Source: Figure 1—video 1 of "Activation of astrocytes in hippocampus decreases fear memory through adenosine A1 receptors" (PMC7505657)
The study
The authors made GFAP-ChR2-EYFP knock-in rats, designed to carry the light-gated channel channelrhodopsin-2 (ChR2), tagged with EYFP, in astrocytes. They use light to manipulate astrocytes in hippocampal CA1 and test what this does to fear memory and anxiety-like behaviour.

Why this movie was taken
It is part of the basic characterisation of the rats, before the behavioural work. An acute hippocampal slice (300 µm, from a 3–4-week-old rat) was bulk loaded with the calcium dye Rhod-2 AM (brighter when calcium rises) and filmed on a confocal microscope. Labels in the frames read "Before Stimulation" at the start and "After Stimulation" at the end. The matching figure panel used 488 nm light for 10 s; that the movie used the same protocol is likely but not stated. The display is blue to purple, probably a pseudocolour scale of Rhod-2 intensity, but no colour key is given. Frame interval, playback speed and scale are not given.

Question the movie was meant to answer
Does the calcium signal in ChR2-expressing astrocytes differ before and after light stimulation, and if so, where and how?

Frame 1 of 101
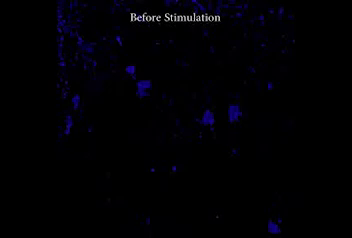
The astrocytes in this slice of young rat hippocampus are at rest, with low cytosolic calcium. Only a handful of compact bodies, probably somata, stand out dimly against near-dark tissue, and a few have short stubs that may be the start of processes. Finer dim specks cluster toward two edges of the field and could be processes or loaded neuropil. The branches that fill each astrocyte's territory are not resolved.

Astrocytes keep resting calcium low by pumping it out of the cell and into the endoplasmic reticulum. In other work, their calcium rises come largely from IP3-triggered release from that store, plus entry across the membrane. The knock-in is meant to add ChR2, a light-gated cation channel that passes mainly protons and sodium, with some calcium. Light could therefore raise calcium directly, or indirectly through store release, altered exchanger activity, or transmitters and potassium acting between cells. The experiment asks whether calcium changes, and where.

Rhod-2 brightness also depends on how much dye each cell took up, so the brighter bodies need not have higher calcium. EYFP is not shown here, so calling these cells ChR2-expressing astrocytes rests on the rat line and their appearance.

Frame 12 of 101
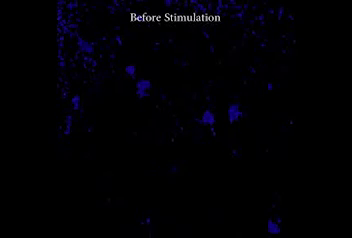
The astrocytes remain at rest: every soma that was visible at the start keeps about the same dim Rhod-2 level, and no rise begins in one cell or passes to a neighbour. A steady baseline suggests that calcium leak and entry are balanced by pumping back into the store and out of the cell. It also suggests that the imaging light is not visibly driving ChR2, though a steady low-level activation already present at the start would look the same.

Among the specks near one edge, another soma-sized body becomes clearer, its signal about doubling to a level like that of the other resting somata, while two isolated specks in the darker tissue fade or vanish. All this happens in one step when a new confocal image replaces the first, so these could be brief local calcium events or sampling noise between two images; image encoding may sharpen outlines too. With no time scale and only two images so far, this quiet stretch cannot give a spontaneous event rate; it serves only as a short baseline.

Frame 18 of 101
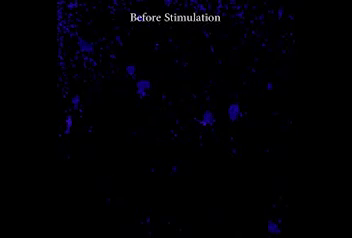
The astrocytes are still at rest under the "Before Stimulation" label: somatic Rhod-2 stays dim throughout, and no rise spreads between cells. Two spots do brighten slightly. One is where a short process joins its soma, in one of the paired cells in mid-field; the other is an elongated body near the edge, perhaps a process or a partly sectioned cell. Both stay brighter through this stretch.

If real, these would be small local calcium rises. Astrocyte processes have little cytosol and much membrane, so in other work modest entry or store release there raises calcium without involving the soma.

However, both spots change in one step, as other cells' outlines and scattered specks change too, and then everything holds. That fits one new confocal image held over several movie frames, so each spot's rise rests on a single time point and noise remains possible.

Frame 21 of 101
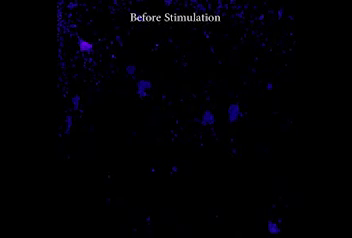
One cell now raises its calcium on its own while the label still reads "Before Stimulation". The Rhod-2 signal jumps across most of its soma, which had been among the dimmest in the field, while the tapering process beside it stays dim and no neighbouring soma follows. Dye content cannot change this fast, so a calcium rise is the best reading.

In other work, astrocytes in slices show spontaneous somatic rises, largely from IP3-triggered store release. A regenerative release of that kind, as IP3 receptors respond to the calcium they free, could explain a large rise confined to one cell. Light leaking onto ChR2 is possible, but would more likely affect several expressing cells together. Rhod-2 also loads non-astrocytes, so the cell's identity is inferred.

The two earlier bright spots, at the process base and in the elongated body, have dimmed again, consistent with brief local events or noise. The baseline is therefore not silent, and later rises must be judged against this spontaneous activity.

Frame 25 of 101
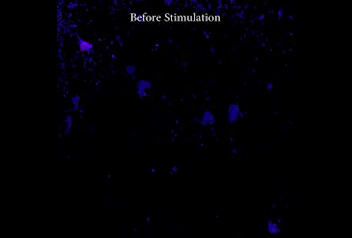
No cell visibly changes over this stretch, still labelled "Before Stimulation". The soma that raised its calcium keeps the same high Rhod-2 signal with the same outline, its tapering process stays dim, and every other soma holds its resting level.

This need not mean that the cell is sustaining its calcium. Even the fine specks repeat almost exactly, so these frames are probably one confocal image held, and the cell's rise rests on a single time point so far. Whether release and pumping are balanced at a plateau, or calcium is already being cleared, will show only when the image next updates. For the same reason, the quiet neighbours do not yet rule out a delayed spread, for example by IP3 passing through gap junctions or by released ATP.

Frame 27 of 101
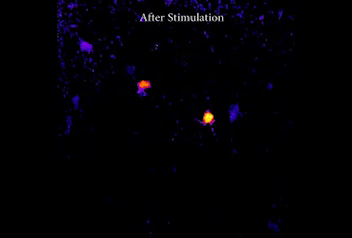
Two cells raise their calcium strongly as the label changes to "After Stimulation". One of the two neighbouring mid-field somata reaches the highest Rhod-2 signal so far, with a smaller rise in its short process stubs. A second, more distant cell brightens mainly in one part of its body. Both far exceed the earlier spontaneous rise, so a response to light is likely, although chance activity in two cells is not excluded.

ChR2 passes little calcium, so its entry was probably amplified. In other CA1 slices loaded with Rhod-2, emptying the stores greatly reduced ChR2-evoked astrocyte rises, and so did blocking the cells' P2Y1 receptors for released ATP (PMC5595839).

The brightest cell's immediate neighbour and one soma near the edge rise only slightly, most other somata stay low, and the soma near the far corner dims. This argues against an equal response in all cells or a wave visible at this point. Cells may differ in ChR2 level, store readiness or dye load. The spontaneously active cell remains raised in this new image, so its rise outlasts one time point. The light period itself is not visible, leaving latency unknown.

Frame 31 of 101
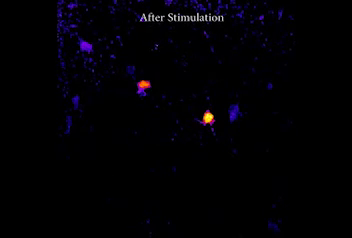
No cell visibly changes its calcium over this stretch. The two strongly responding cells, their much weaker neighbours and even the fine specks keep the same Rhod-2 pattern, so this is probably still the single confocal image that appeared with "After Stimulation". It therefore cannot show whether the two cells are holding a plateau, still rising or already clearing calcium, nor whether the quiet cells will respond later.

The held image does show where the signal lies. In the brightest cell it fills the soma and weakens into several short processes, one of which continues as separate dim segments. That radiating form fits an astrocyte. The weaker process signal need not mean less calcium there, because thin branches hold little dye and pass in and out of the optical section. For the same reason, the dimmer part of the second responding cell could be a process base, or part of an overlapping cell that responded less.

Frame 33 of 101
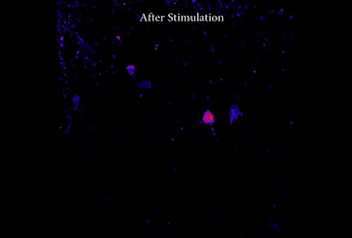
The responding cells are now losing their calcium signal, each at its own pace, so the rise was a transient rather than a shared plateau. In a new confocal image the brightest mid-field cell drops to about half and remains the most active. The second responder falls to below its level before stimulation, and so does the spontaneously active cell. Pumping into the endoplasmic reticulum and out of the cell probably now exceeds release and entry. In other Rhod-2-loaded CA1 slices, ChR2-evoked astrocyte signals decayed with a time constant of about 18 s after the light ended (PMC5595839), but no clock here allows a comparison.

Clearance alone may not explain the undershoot. The second responder's dimmer part, visible at rest, has almost vanished, as has a small body near another edge, and the fine specks across the tissue take on a new pattern without sideways drift. A change in focal depth, perhaps with tissue swelling, could therefore contribute.

Meanwhile the soma next to the second responder rises, mainly at its end facing away from it, and a small process-like spot farther off brightens. IP3 or ATP passing from the neighbour could explain the delay, but independent activity or a change of focal plane fits as well.

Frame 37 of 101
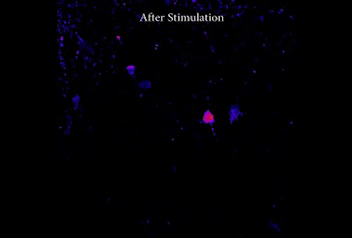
No cell visibly changes its calcium over this stretch. The brightest mid-field cell keeps its partly reduced Rhod-2 signal, the second responder stays below its original resting level, and the late-rising soma beside it still shows its signal mainly at the far end. Even the fine specks repeat, so this is probably one confocal image held and adds no new time point.

The partial fall in the brightest cell therefore still rests on a single step. It could be the start of a steady decline, as pumps refill the store, or a dip between repeated release events, which astrocytes in other work can produce when IP3 stays raised. Likewise, the one-ended signal in the late-rising soma could be a local rise that will fill the cell or one that will stay confined. The next image should help separate these possibilities.

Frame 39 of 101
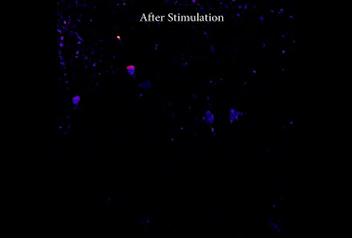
The most active mid-field cell has now lost its raised calcium signal. In a new confocal image its somatic Rhod-2 falls slightly below its level before stimulation, so the earlier partial drop was part of a continuing decline. Release has probably ended, letting pumps return calcium to the store and out of the cell. Its quiet neighbour also dims, though it never made a large rise, and both somata turn patchy; the spontaneously active soma and the elongated body near the edge almost disappear. So shared a fall suggests that a change in focal depth adds to calcium clearance. One short process segment stays bright beside the mid-field soma, perhaps because branches can handle calcium locally.

Activity elsewhere is still growing. The late-rising soma brightens further at its far end, the process-like spot beyond it becomes the strongest signal in the field, and a soma nearer the edge rises. Rises amid this general dimming favour local calcium changes, although a new plane could also bring bright structures into view. Staggered timing suggests delayed signalling between cells, but independent events would look similar, and no continuous wave joins them. The one-ended rise has now persisted without filling the soma, favouring a confined source or overlapping process.

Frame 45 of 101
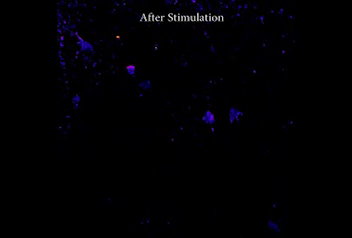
The cell that rose spontaneously before the light raises its calcium again, as earlier responders clear theirs, so the "After Stimulation" period holds staggered transients rather than one shared rise. In a new confocal image its soma reappears among the specks near the edge, in the same place as before and joined to the same tapering process. The balance has changed: the somatic Rhod-2 signal is only somewhat above its first resting level and well below its first rise, whereas the process is brighter than it was then. Part of that process had stayed visible while the soma was dark, so calcium may have risen there first and then reached the soma, but one update cannot prove the order. Return toward the earlier focal plane could add to the soma's reappearance, though nearby cells do not all brighten with it.

The lower edge soma falls back after its brief rise, and the far end of the late-rising soma and the spot beyond it decline a little. The mid-field cell that had cleared brightens modestly again, and the far-corner soma rises slightly. Lingering IP3 and a partly refilled store could permit such renewed release, though spontaneous activity also fits.

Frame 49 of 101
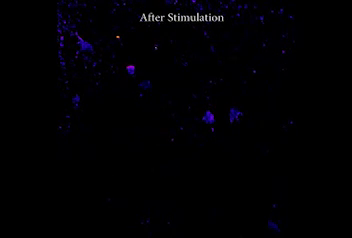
No cell visibly changes its calcium over this stretch. The reactivated soma near the edge and its brighter process, the far end of the late-rising soma and the process-like spot beyond it all keep the same Rhod-2 signal. The fine specks repeat too, so this is probably one confocal image held rather than a measured plateau.

The renewed rise in the mid-field cell therefore still rests on a single time point. Within that image, its signal is stronger on the side of the soma facing its quiet neighbour, with a separate bright process segment close by. That unevenness could mean calcium release near one group of store channels, but uneven dye or a process crossing the soma would look similar. The next image should show whether this second rise grows, as repeated store release would predict, or fades like a small fluctuation, and whether the edge cell's soma catches up with its process.

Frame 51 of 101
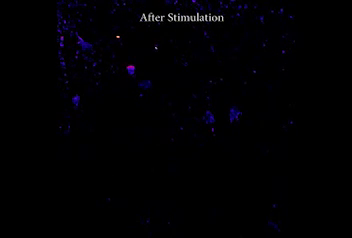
The mid-field cell has ended its second, smaller calcium rise: in a new confocal image its somatic Rhod-2 falls back to about the level of its quiet neighbour, both now dimmer than before stimulation. This cell therefore made one large transient and then a weak, brief one. A partly refilled store, or less IP3, could limit the second release, but a spontaneous fluctuation fits too. The process segment beside it stays bright, as it did after the first rise, so it probably handles calcium separately or belongs to another structure.

The other cells do not follow in step. The reactivated edge soma dims slightly without catching up with its process, and the far-corner soma fades. The lower edge soma rises again, and the far end of the late-rising soma and the process-like spot beyond it recover after their small decline. That decline was thus not the start of clearance. Such independent timing argues against one shared drive at this stage and suggests local store release in each cell.

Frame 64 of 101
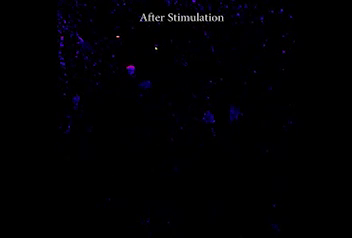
The edge cell clears calcium from its soma while its process stays high, so the two compartments now separate in time. Its soma falls almost to background in one new confocal image, then returns faintly in the next, but the tapering process keeps a strong Rhod-2 signal throughout. Thin processes have more membrane per volume, so local entry could sustain calcium there after somatic release ends; an overlapping bright process remains possible.

The mid-field cell makes a third, small somatic rise, only back to its level before stimulation, and then subsides. Its bright process segment weakens slightly during that rise and is almost gone in the next image, so it shows no rise with the soma. Weak repeats like this fit brief store release, but do not exceed spontaneous levels. The lower edge soma also declines, so somatic activity is mostly waning.

The far end of the late-rising soma and the spot beyond it stay bright through both updates, while a second tiny, isolated spot in the same part of the tissue brightens to near the top of the display and holds. Such persistence fits prolonged local rises, but also dye trapped in small compartments, so these are weaker evidence of ongoing signalling.

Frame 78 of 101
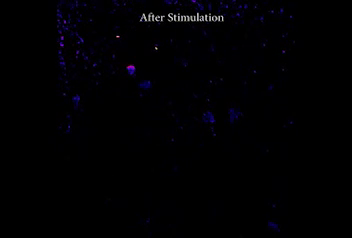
The edge cell has now cleared calcium from its process as well as its soma. In one new confocal image the soma disappears into the surrounding specks and the process drops to a thin, weaker line, and both stay low afterwards. The shared fall suggests that the process signal was a real calcium rise in the same cell, making an unrelated bright process less likely. Its later clearance fits pumping and extrusion catching up once entry or release there had stopped.

Both mid-field somata dim slightly in the same step, with no renewed large transient. The far-corner soma instead brightens modestly and holds through the later update, though it stays far dimmer than at the start. Such a late, isolated change is hard to tie to the light and could be spontaneous.

The one-ended soma and the bright spots beyond it change little while other cells cycle. That fits trapped dye or very slow clearance at least as well as ongoing release. No soma has simply returned to rest: the mid-field pair and the second responder are at less than half of their signal before stimulation. Lower calcium, bleaching or a changed focal depth could each contribute.

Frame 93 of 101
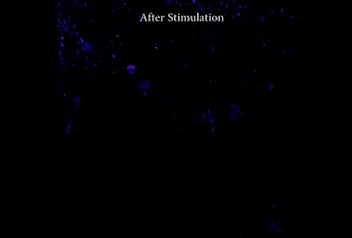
The edge cell makes another weak calcium rise, so its last clearance was a pause between events. Its process regains Rhod-2 signal first, then brightens further as the soma faintly reappears; in the next image the soma strengthens while the process weakens. The process thus peaks before the soma, unlike the spontaneous rise before the light, when the soma rose and the process stayed dim. In other work, calcium signals in CA1 astrocytes of awake mice travelled on average from fine processes to the soma over seconds (PMC11089000), so calcium rising in the process and recruiting somatic stores could explain this order. But the soma only approaches its original resting signal, and so small and late an event could be spontaneous.

Elsewhere calcium mostly falls. The far-corner soma rises a little more, then loses its isolated rise; later the lower edge soma dims and the mid-field cell that peaked first becomes patchy, while its neighbour holds or fills in slightly.

The one-ended soma's bright end weakens and the spots beyond it fade almost completely. Slow calcium clearance could explain this, although bleaching or slight focus drift could also dim them.

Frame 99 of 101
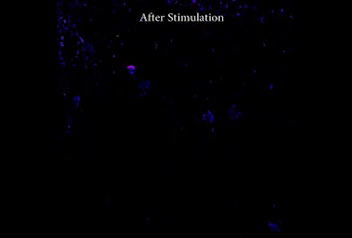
The edge cell is clearing its latest somatic calcium rise: the signal stays steady while one image is held, then at the next update the soma sinks into the surrounding specks as its process remains a thin, clear line. The process also outlasted the soma in this cell's earlier events after stimulation, so it probably handles calcium separately, through longer entry or slower extrusion.

The mid-field pair trade places. The cell that peaked first fills in again modestly as its neighbour becomes patchy, and the far-corner and lower edge somata also brighten slightly. Opposite changes in adjacent cells argue against a shared focus shift in this step and could reflect independent, low-level store release, but all four remain well below their signal before stimulation, so noise is hard to exclude.

The one-ended soma regains a strong signal at its bright end, while the spots beyond it stay almost dark. Bleaching cannot reverse this way, so its previous dimming was probably a calcium fluctuation rather than final clearance. These late events remain weaker than the first post-stimulation peak, and light need not be driving them.

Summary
Astrocytes keep cytosolic calcium low by pumping it into the endoplasmic reticulum and out of the cell. ChR2 passes mainly protons and sodium, so a large light-driven rise probably needs amplification; in other CA1 slices it depended largely on calcium stores and P2Y1 receptors for released ATP (PMC5595839). Through frame 18, Rhod-2 signal was low, with only slight local fluctuations. By frame 21 one soma near the edge rose spontaneously. As the label changed at frame 27, a mid-field cell and a more distant cell rose strongly while others changed little. The second responder was below its resting signal by frame 33 and the mid-field cell by frame 39, with weak repeats by frames 45 and 57. A soma beside the second responder and a spot beyond it rose from frame 33. The edge cell dimmed by frame 33 and brightened again by frame 45 and, more weakly, around frame 93. A new confocal image appears about every six movie frames, so the movie holds only about four images before and thirteen after stimulation.

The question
Partly. Calcium signal does differ: apart from one spontaneous somatic rise, it was low before stimulation (frames 1–25), then rose strongly in two cells afterwards (frames 27–37). The rise was clearest in one mid-field soma, with weaker process signal and only slight rises in its neighbour and one edge soma. Staggered, local changes followed (frames 33–51) rather than an equal rise or visible wave. By frame 99 most somata were dimmer than before stimulation. A light effect is likely, but the movie cannot prove it: there is spontaneous activity before stimulation, as in most ChR2-expressing, Rhod-2-loaded astrocytes elsewhere (PMC5595839), the baseline is short, few cells respond, the light period and time scale are not shown, and there is no ChR2-negative or light-only control. EYFP is not displayed, so expression in the responders is unconfirmed.

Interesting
1. Soma and process separated in the edge cell. The soma rose almost alone at frame 21, but after stimulation the process outlasted it (frames 33, 57–64 and 99) and peaked before it around frames 87–93. Processes may initiate or prolong calcium signals. Moderate confidence that the compartments differ, low for the cause; test with fast volumetric imaging of a genetically encoded sensor, with and without IP3R2.

2. Most somata fell below their starting signal after light. The far-corner soma dimmed at frame 27; at frames 33–39 others followed and the speck pattern changed across the field, without sideways drift, and largely kept its new form. Tissue swelling or a focus shift, bleaching or lower calcium could each contribute. Moderate confidence that the dimming is real, low for its cause; test with z-stacks and a ratiometric sensor or a calcium-insensitive reference dye.

3. One soma held a raised signal mainly at one end from frame 33, dimming around frame 93 and recovering by frame 99. Rhod-2 can accumulate in mitochondria (PMC12271852), so slow mitochondrial calcium is possible, as is an overlapping process. Low confidence; test with targeted mitochondrial and cytosolic sensors at higher resolution.

